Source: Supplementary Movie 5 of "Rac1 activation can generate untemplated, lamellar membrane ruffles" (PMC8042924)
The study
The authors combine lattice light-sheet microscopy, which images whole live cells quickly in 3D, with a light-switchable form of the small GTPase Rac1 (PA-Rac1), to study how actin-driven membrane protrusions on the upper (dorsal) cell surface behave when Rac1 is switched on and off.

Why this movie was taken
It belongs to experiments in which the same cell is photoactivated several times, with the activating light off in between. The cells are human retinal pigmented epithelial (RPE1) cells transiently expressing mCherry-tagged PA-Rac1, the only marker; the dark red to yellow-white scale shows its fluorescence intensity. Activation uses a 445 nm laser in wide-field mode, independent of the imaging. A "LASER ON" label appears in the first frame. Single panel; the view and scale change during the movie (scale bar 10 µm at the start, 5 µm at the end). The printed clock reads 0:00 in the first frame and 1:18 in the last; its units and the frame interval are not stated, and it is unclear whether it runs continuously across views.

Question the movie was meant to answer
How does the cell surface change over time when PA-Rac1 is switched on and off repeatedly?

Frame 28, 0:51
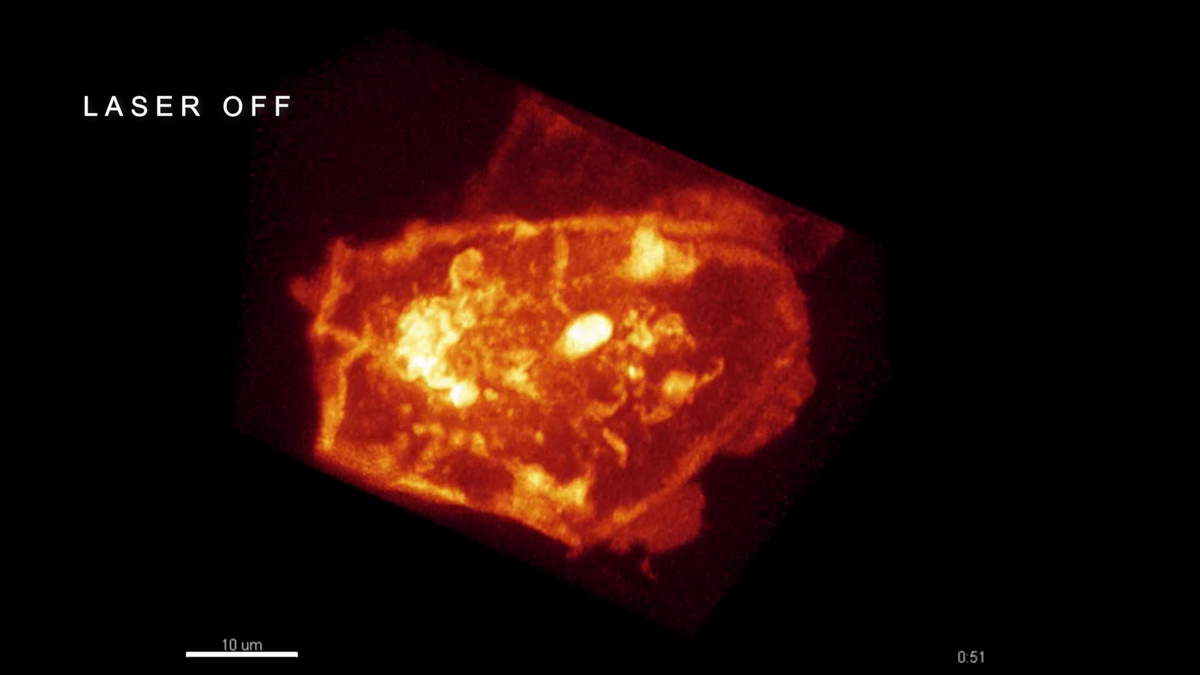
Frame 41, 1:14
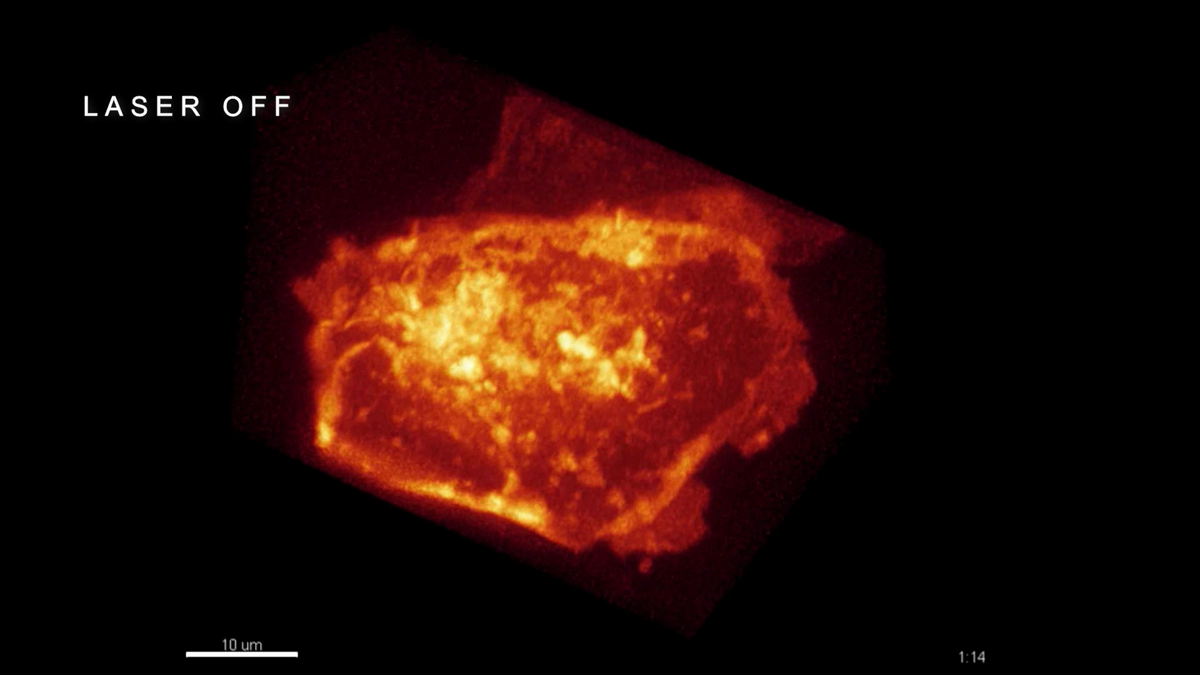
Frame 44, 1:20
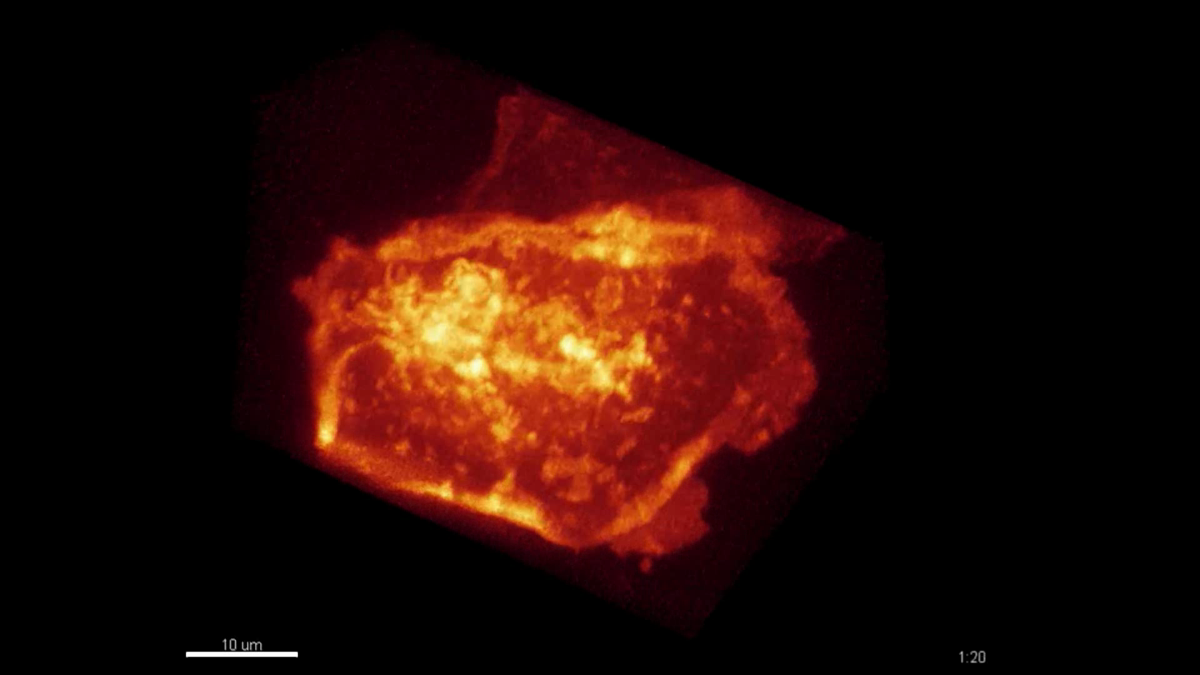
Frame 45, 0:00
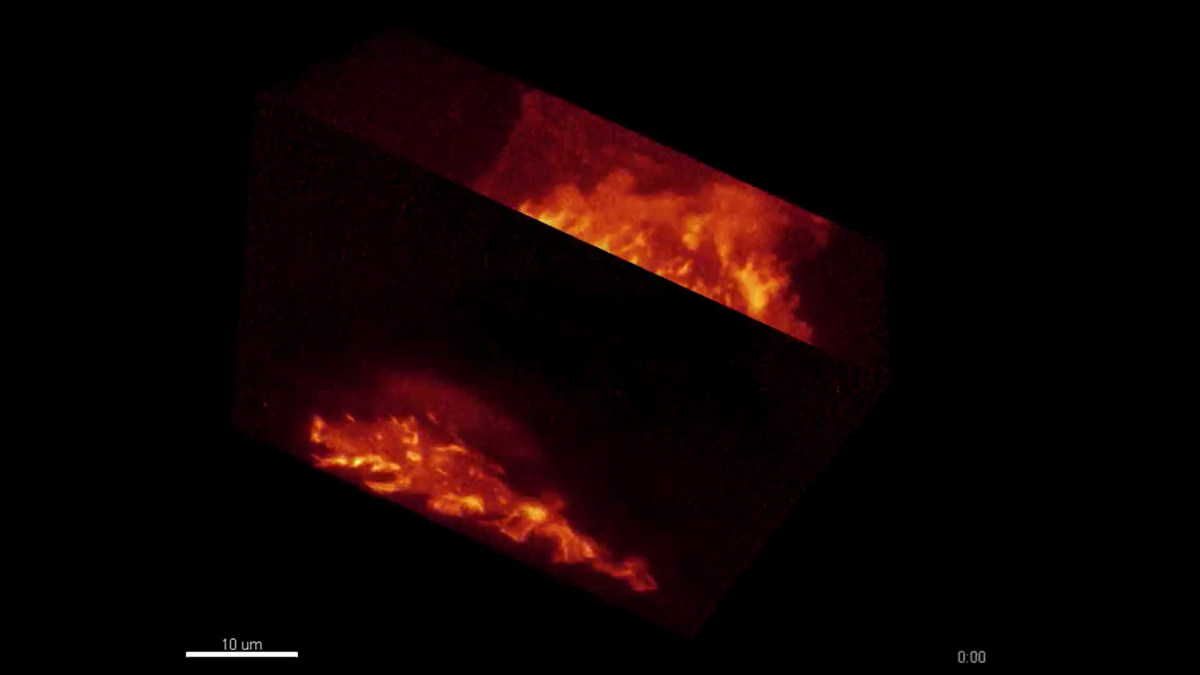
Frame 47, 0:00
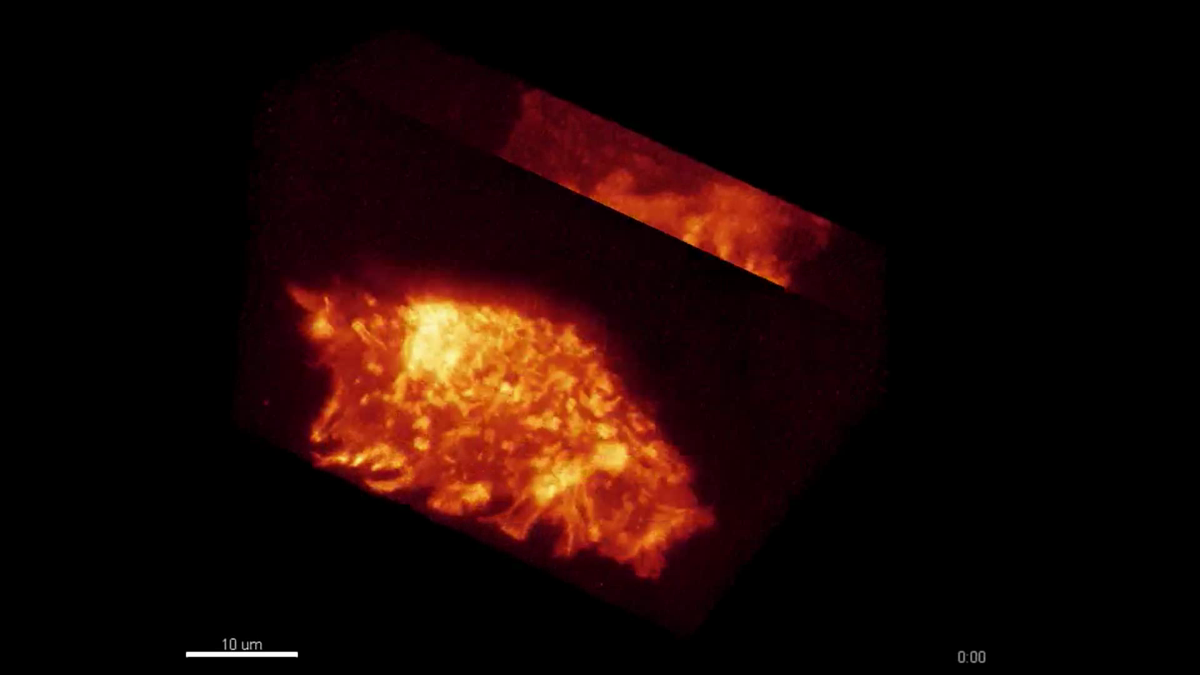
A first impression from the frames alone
After light-off, a ruffle cluster packs into a smooth sphere, then unpacks into flaps and a bar. Seen: loose folds gather by 0:43-0:46, form a stalked knob and then a smooth, very bright oval or sphere about 3-4 µm wide at 0:51-0:53. It stays compact to about 1:00, with thin flaps at its border, then opens into a flattened bar by about 1:07-1:10. Both views of this cell show it. In the first view the body also seems to shift a few µm toward the cell body as it compacts and rounds up. Known: a dying ruffle usually flattens, fades or closes into a fluid-filled macropinosome. Inference: removing Rac1 drive in the dark may let crosslinked actin, membrane adhesion or myosin ball up the sheets, giving a metastable membrane store that later reopens. mCherry cannot separate stacked membrane from locally concentrated PA-Rac1, and saturation could hide a lumen.

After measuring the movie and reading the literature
Folded membrane balls up, then light reopens it
In one cell, after one switch-off of the activating light, a cluster of sheet-like folds packed into a dense bright ball, and the authors' own figure shows it unfolding under the next light period, so the event is already in their paper.

The boldest claim kept rests on one ball, in one cell, after one of its three switch-offs. What holds it together, whether outside fluid can enter, and what it would do in continued dark were not tested and cannot be tested from these files.

What is seen is clear. A tuft of membrane sheets on the upper surface gathers, stands up as a knob and packs into a dense ball about 3 µm across; it then grows thin flaps and opens into a bar. In the top view solidity rises from 0.57 to 0.96 before the outline flattens to 3.6 by 1.9 µm; the side view agrees. A detector picks out this object in frames 28-35 and nothing else in the first view. Movies 4 and 6 show the same event; in the almost unclipped Movie 4 no lumen is visible.

The first reader's interpretation needs a correction. The top-view label reads LASER OFF through frame 43, which suggests that the ball reopens in the dark. The side view drops that label after frame 86, and the views also disagree about the earlier switch-off. The authors' Fig. 2c bar puts the collapse in OFF and the unfurling in ON, stimulation 4. Renewed Rac1 activity is therefore the best cause of the unfurling. Two measurements weaken this: a small flap is already present at frame 86, while the side view still says OFF, and the ball's display brightness has begun to fall by about then. With one event and no dark control, cause is inferred from timing.

Switch-off does not generally make such balls. The labelled switch-offs in two other movies gave none: 0 of 1 in Movie 3 and 0 of 3 in Movie 10. Fig. 3 also shows ruffles receding without a ball.

The paper already reports the event. It says the folds 'collapsed onto very bright compact structures owing to actomyosin contractility' and unfurled on reactivation, and the movie caption repeats this. The contractile cause is asserted there. Fig. 5a shows low MyoIIA in activated ruffles, which is no test of a collapsing one. One marker cannot separate stacked membrane from concentrated PA-Rac1.

The nearest outside work is on macrophages, where PA-Rac1 switch-off leaves many cups unsealed, and where spherical forms collapse back when PI3K is inhibited. What I add is measurement and a warning about the labels. A dark control, a myosin inhibitor and an outside dye, over many cells, would decide the mechanism.

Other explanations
1. Reopens by itself in the dark (first reader's metastable store). For: top-view OFF label; first small flap at or before switch-on; no dark control. Against: Fig. 2 marks the main unfurling as stimulation 4, and the side-view label is gone. 15% that it would have opened anyway; 7% that it actually opened in the dark.
2. Fluid-filled macropinosome. For: the paper reports macropinosomes after switch-off in other cases. Against: filled, not ring-like, in Movie 4 and the Fig. 2a slice; opens into sheets. A small lumen or a blurred one is not excluded. 5%.
3. Bleb. Against: forms from visible folds and sends out sheets. 2%.
4. Local PA-Rac1 enrichment. Not separable with one marker; 25% as contributor, under 5% alone, because the shape changes.
5. Clipping or projection. Clipping exaggerates smoothness in the main movie; Movies 4 and 6 still show the ball, with texture in Movie 6. 2%.

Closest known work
Nearest: PMC8042924 (the source, opened): identical event, with collapse and light-driven unfurling stated and figured. Left as new: nothing biological, only measurements and the label conflict.
PMC8203412 (opened at passages): PA-Rac1 ON/OFF in RAW264 macrophages; after OFF about 30% of unclosed cups close and about 70% disappear, many turning into Rab10 tubules. Same switch; differs in that they are open cups, not a dense ball that unfurls.
PMC8355319 (opened at passages): lattice light-sheet; with PI3K inhibited, fully spherical forms collapse back into the surface. Same unsealed spherical stage; different cells and perturbation.
PMC11006906 (abstract opening only): Salmonella and membrane reservoirs; related idea only.

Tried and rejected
Independent repeat: a detector that finds the ball in 8 consecutive frames (28-35) of the main top view gave 0 hits in Movie 3, 0 in Movie 8 and 2 in Movie 10, every second frame. The Movie 10 hits lie at the lower left, where the sheet shows a bright object outside the cell. A looser detector gave hundreds of small hits in Movies 3 and 8 and was dropped as unspecific. The strict one needs 2-fold contrast, so it could miss a ball over a bright cell body; by eye Movie 3's ruffles thin and branch after OFF, with no ball. Movie 8's lasting bright spot does not unfold and was not counted. Obvious lumen: looked for in Movie 4, none seen. Clock to seconds: landmark matching gave inconsistent rates (about 10-14 s per unit), so I use the figure's seconds. Movie 6 fixed-threshold area was ambiguous once flaps merged with the cell.

